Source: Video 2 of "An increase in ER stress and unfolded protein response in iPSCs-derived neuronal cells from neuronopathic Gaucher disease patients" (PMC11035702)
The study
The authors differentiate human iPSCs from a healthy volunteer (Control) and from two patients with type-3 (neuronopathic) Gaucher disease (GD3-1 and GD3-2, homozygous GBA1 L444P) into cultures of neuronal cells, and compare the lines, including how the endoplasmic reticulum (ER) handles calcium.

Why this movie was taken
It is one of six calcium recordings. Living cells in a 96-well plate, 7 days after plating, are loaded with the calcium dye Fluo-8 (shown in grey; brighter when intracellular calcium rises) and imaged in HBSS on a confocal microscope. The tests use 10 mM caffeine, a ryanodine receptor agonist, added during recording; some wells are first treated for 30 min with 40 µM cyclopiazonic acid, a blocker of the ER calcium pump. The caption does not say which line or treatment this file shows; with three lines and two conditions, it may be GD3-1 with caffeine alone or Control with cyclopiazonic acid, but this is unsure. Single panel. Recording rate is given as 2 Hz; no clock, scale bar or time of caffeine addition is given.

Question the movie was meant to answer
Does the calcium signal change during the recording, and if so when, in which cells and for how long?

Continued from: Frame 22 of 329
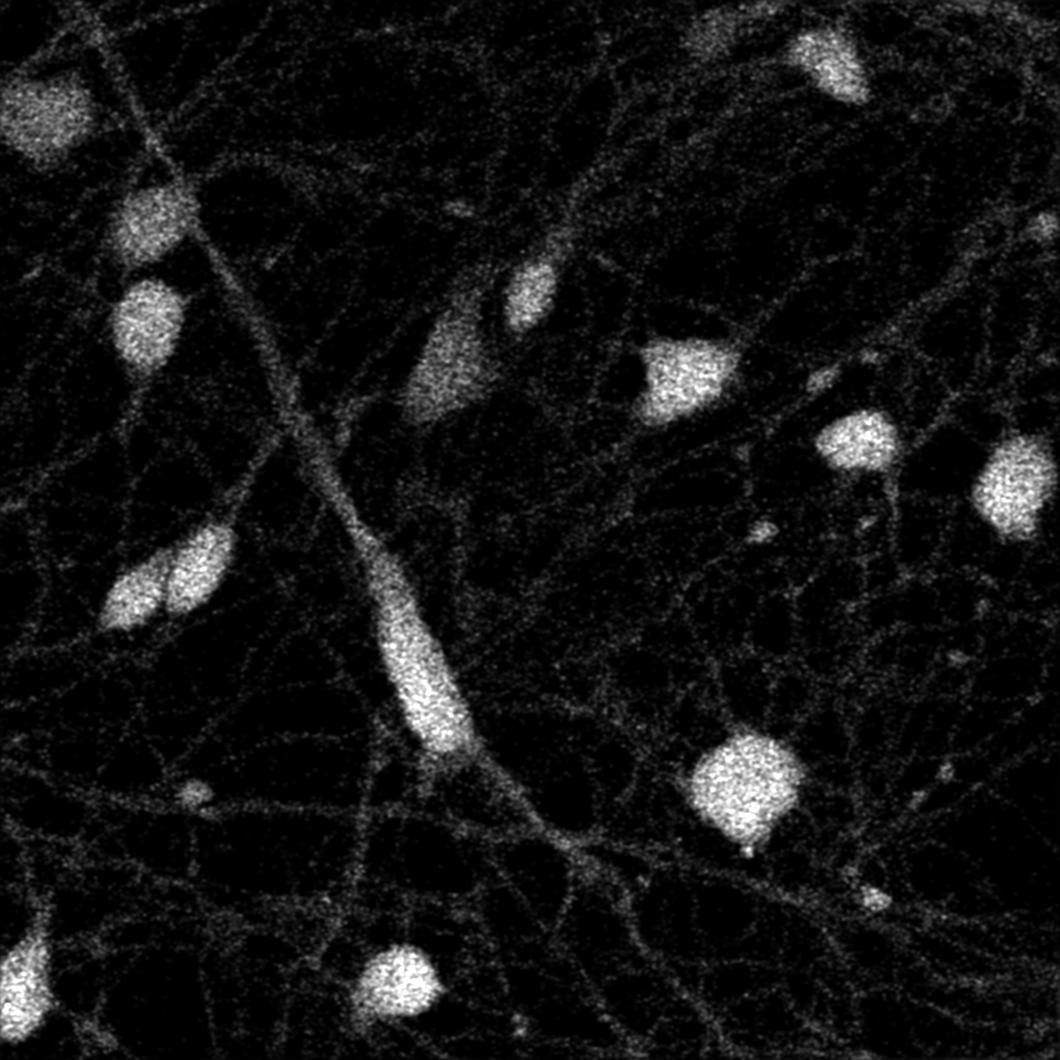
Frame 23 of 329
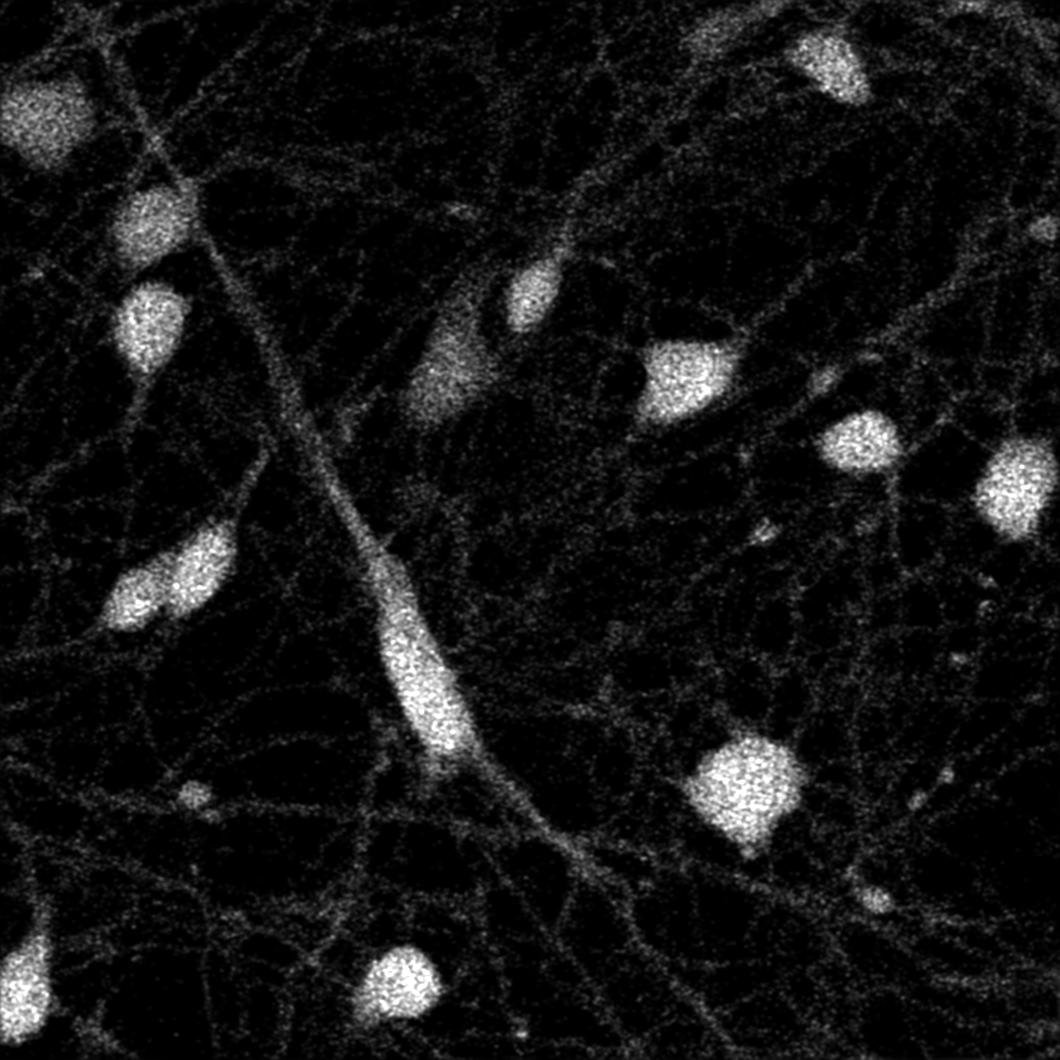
The culture snaps back to almost its starting position in this half second, and the cells' signal returns with it. Most somata are again between their starting level and 5% above it. The broad tapered soma recovers only partly, staying about 4% down. The coincidence of return and recovery is strong evidence that the preceding brightening and dimming were mechanical and not calcium.

The thin neurites now stand about 4% above their own baseline, having been at or below it throughout the disturbance. That could be a residue of focus, or the first small rise in cytosolic calcium now that the cells can be compared in the same place. Neurites hold little cytosol for their membrane area, so a modest entry or release would show in them early. Only persistence can decide between these.

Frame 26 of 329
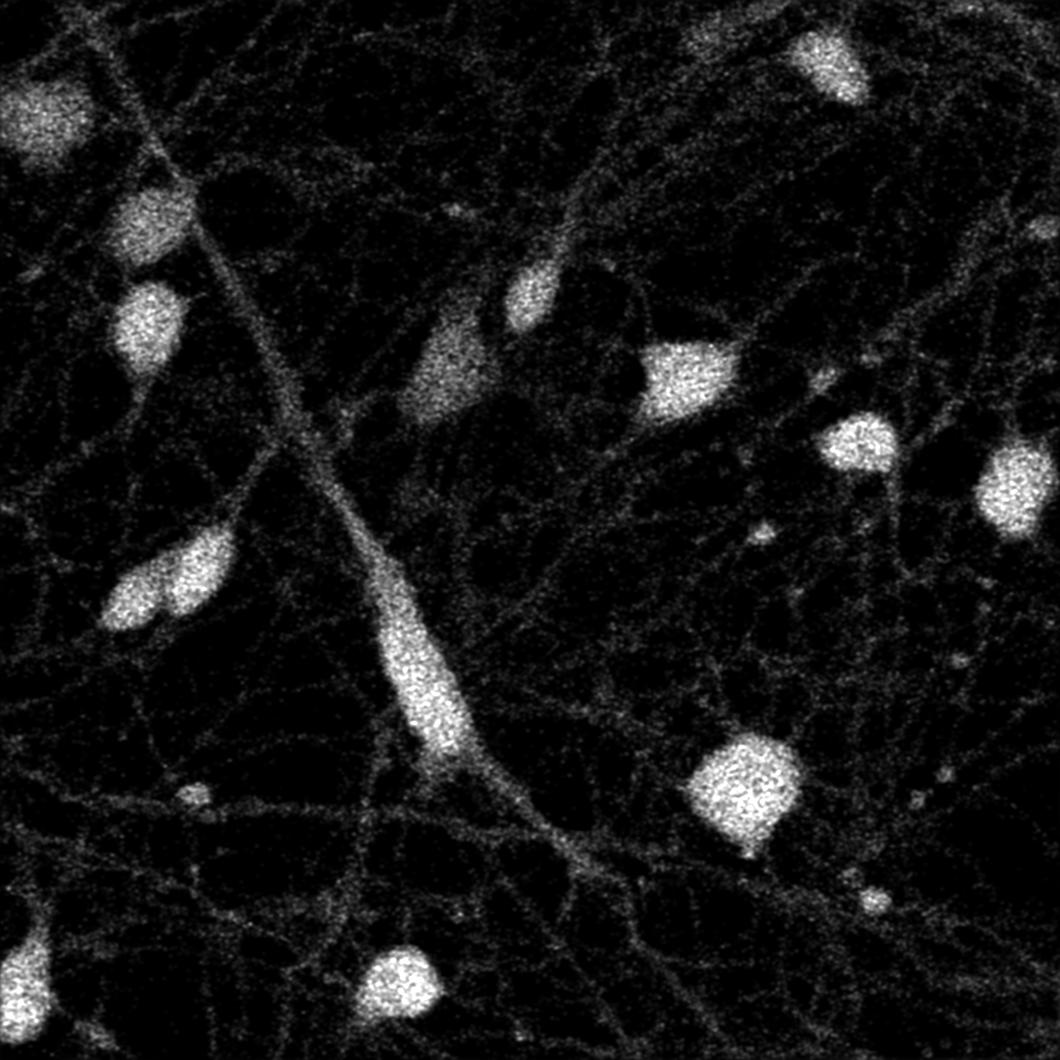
A small rise in cytosolic calcium has probably begun across the culture. With the cells back in position, the large round soma, the angular cell and the spindle-shaped cell climb steadily over this 1.5 s to about 6-7% above their starting level. Other bright somata gain less, and the fine neurites reach nearly 8%. The broad tapered soma stays slightly below where it began.

Unlike the jumps of the preceding seconds, this change goes one way and occurs without sideways movement. Caffeine opening ryanodine receptors on a poorly filled store could produce it, as could a little calcium entry provoked by the liquid addition, or slow settling of the optical slice. It is far from a large emptying of the ER: it is gradual, within a few percent, and not shared by every cell.

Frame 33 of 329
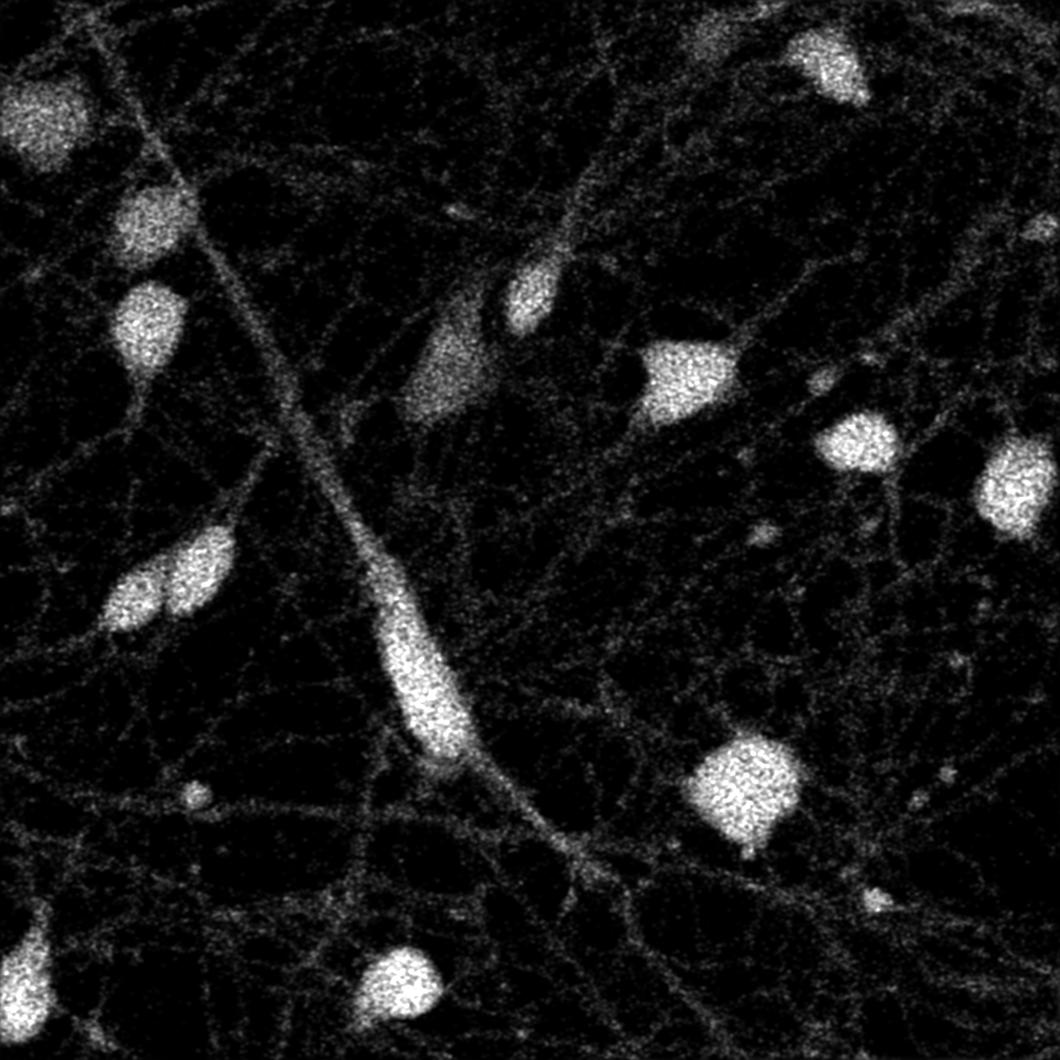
The small shared calcium rise continues over these 3.5 s. The large round soma, the angular cell and the spindle-shaped cell reach about 9% above their starting level, most other bright somata 4-8%, and the neurite mesh and the spindle-shaped cell's long process about 12%. The broad tapered soma only returns to its starting level.

The rise has now lasted more than five seconds with the culture still and the detail of the neurites no sharper relative to their brightness, so a real change in cytosolic calcium is likelier than focus, though slow settling of the slice cannot be excluded. Its larger size in thin processes is notable. In cultured hippocampal neurons 10 mM caffeine raised calcium less in dendrites than in the soma (PMC9795003), so entry across the membrane, which favours thin processes, is possible here as well as ER release. Percentage gains in very dim neurites are also less certain. The rise is small for a filled store opened by caffeine.

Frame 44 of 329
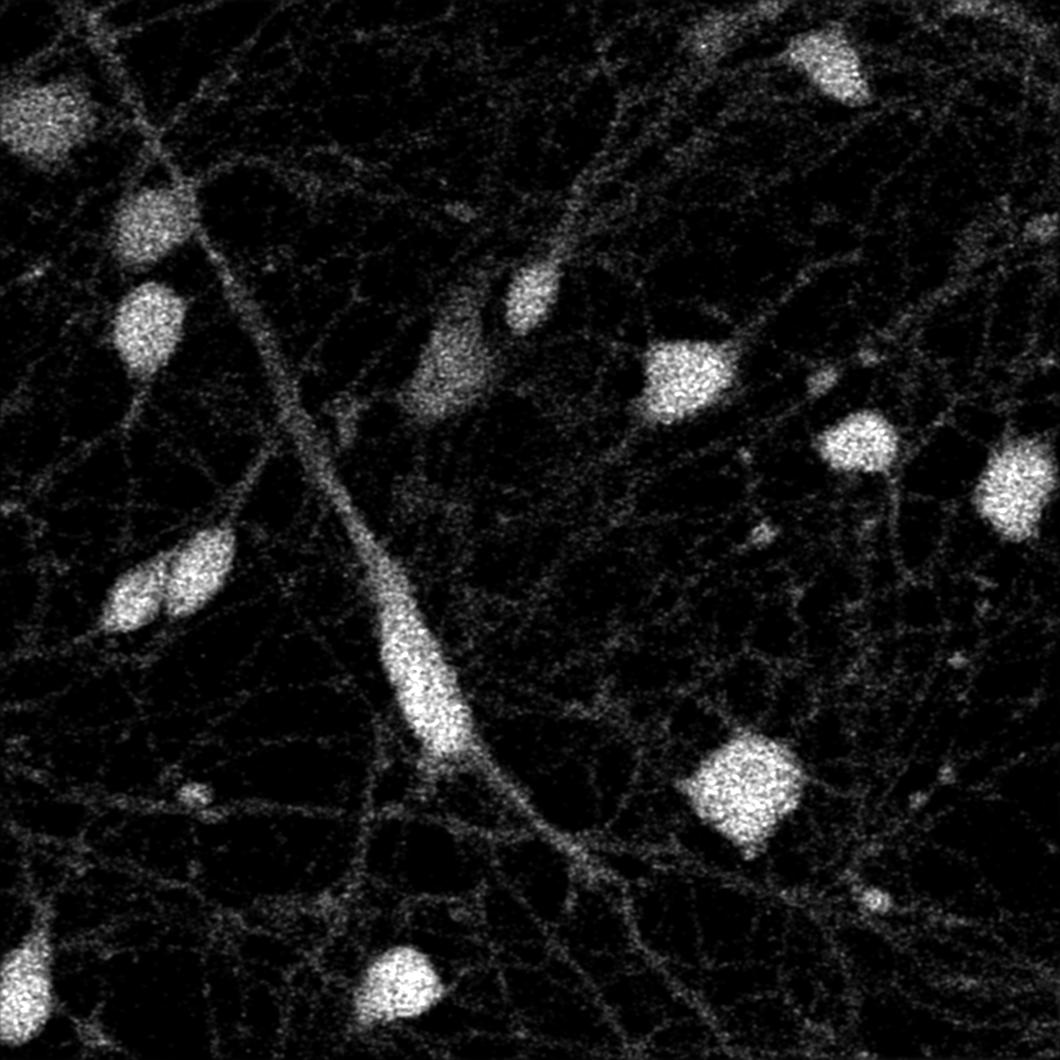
The shared calcium rise crests at about 17-18 s and then begins to ease, so extrusion, with SERCA uptake if that pump is working, is starting to outpace whatever let calcium in. The angular and large round somata fall back from about 9% to 5-6% above their starting level by 21.5 s, and the neurite mesh stays near its peak of about 12%.

The spindle-shaped cell behaves differently. Its soma holds its gain, and its long process goes on climbing to about 16%, so calcium in this cell is still being supplied while its neighbours recover. The broad tapered soma stays within about 2% of its starting level.

A rise over several seconds to a low crest is not the sudden, large efflux expected from full stores. In two of the study's other recordings, signal over the whole field climbs by roughly 80-105%, so the assay can show far bigger responses than this one.

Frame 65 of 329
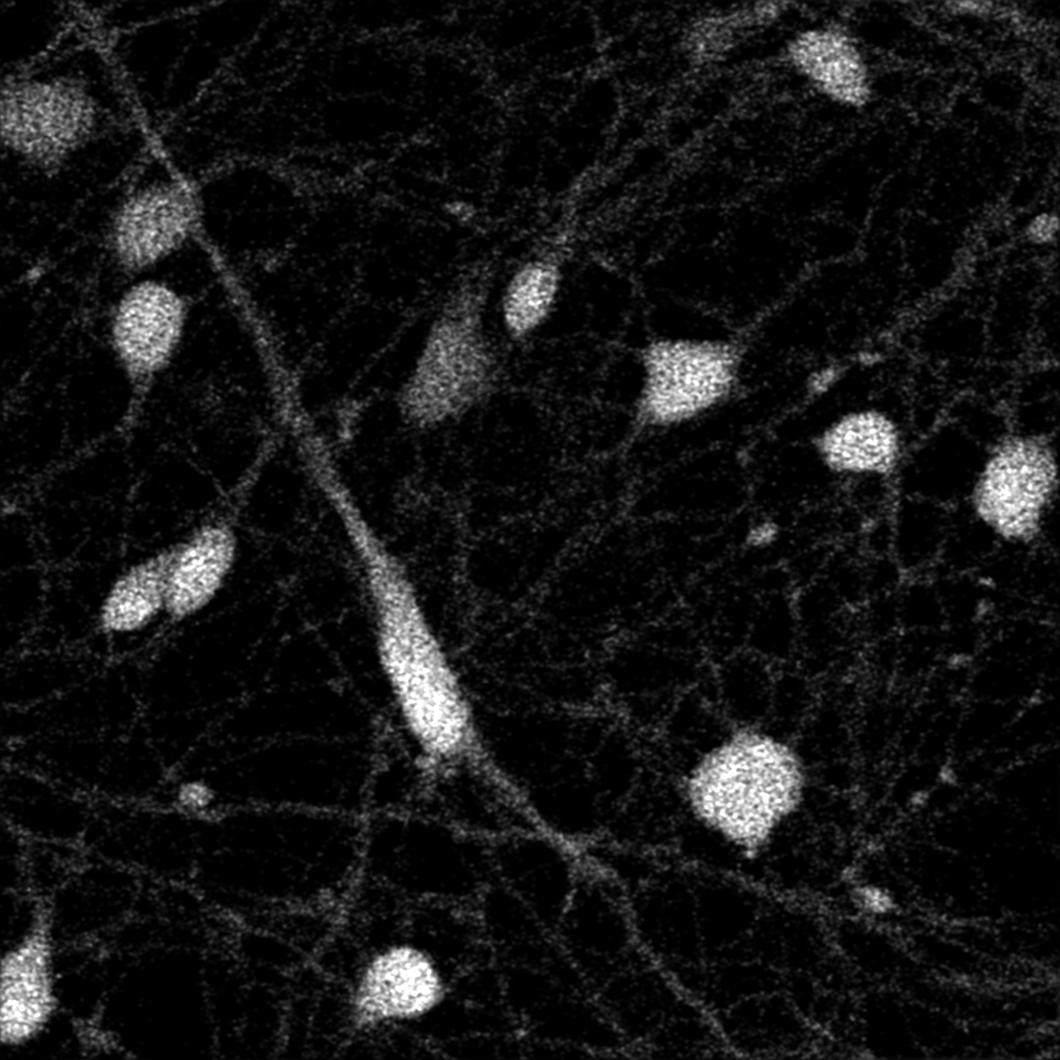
The neurons clear most of their shared calcium rise over these 10.5 s. The neurite mesh falls from about 12% to 7.5% above its starting level, and the angular, paired and large round somata end only 2-4% above theirs. A decline over tens of seconds is much slower than the recovery from the mechanical dip and fits gradual extrusion.

The spindle-shaped cell peaks later than the rest, at about 26 s, when its soma is about 8% and its long process about 17% above the starting level; it then declines as well. Soma and process rise together and their neighbours do not, so this cell has probably received an additional calcium input of its own, perhaps from a spell of firing or from its stores. The broad tapered soma shows no transient. The culture remains still throughout, which argues against focus for the spindle-shaped cell's separate peak.

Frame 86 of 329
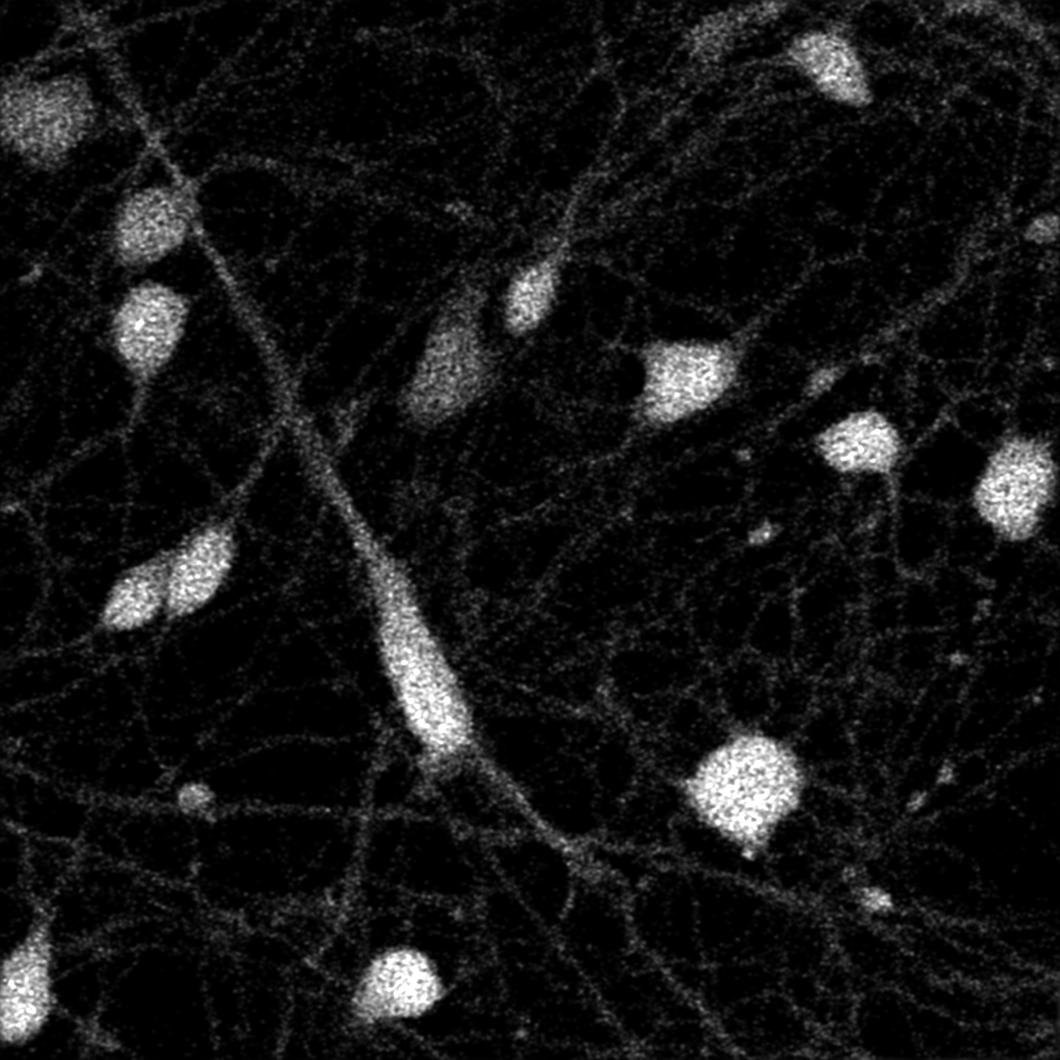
The large round neuron begins a calcium rise of its own. Its soma had settled to about 2-3% above its starting level, turns upward at about 36.5 s, and stands about 11% above by 42.5 s. Meanwhile the other somata and the neurites go on declining, the spindle-shaped cell and its long process among them, and the broad tapered soma remains slightly below its starting level.

The brightening fills the whole cell body and leaves its neighbours unchanged in a still culture, so a focal shift does not explain it. The climb takes several seconds, too slow for a single action potential. A train of spikes, release from internal stores, or store-operated entry could each produce it, and the movie does not tell them apart. If SERCA is blocked, entry becomes likelier than store release. Either way the cell's calcium handling and its dye are responsive, so the modest culture-wide response was not a failure of the dye.

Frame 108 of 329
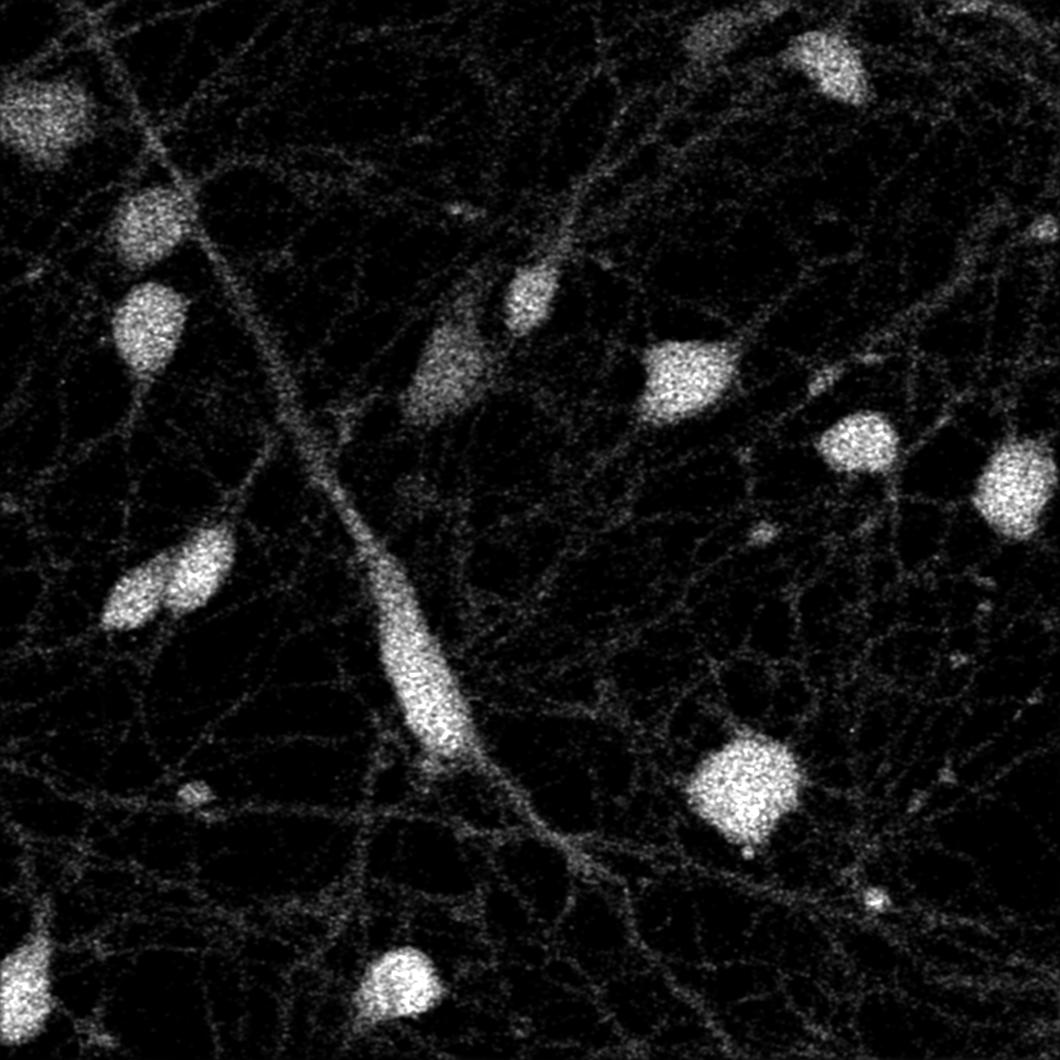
The large round neuron completes the upstroke of its own calcium transient and starts to recover. Its soma peaks at about 45 s, roughly 12% above its starting level, falls by half its rise in about 6.5 s, and is about 6% above by 53.5 s. A rise of several seconds and a slower fall is typical of somatic calcium being extruded after a prolonged input.

The other neurons do not take part. The angular cell, the spindle-shaped cell and the paired somata end about 1-3% above their starting levels, the neurites about 4%, and the broad tapered soma a few percent below. The event is therefore not a second wave through the culture nor a network burst. It shows that at least one cell can still raise its cytosolic calcium after the early shared rise has largely passed, but not whether that calcium came from the ER or from outside.

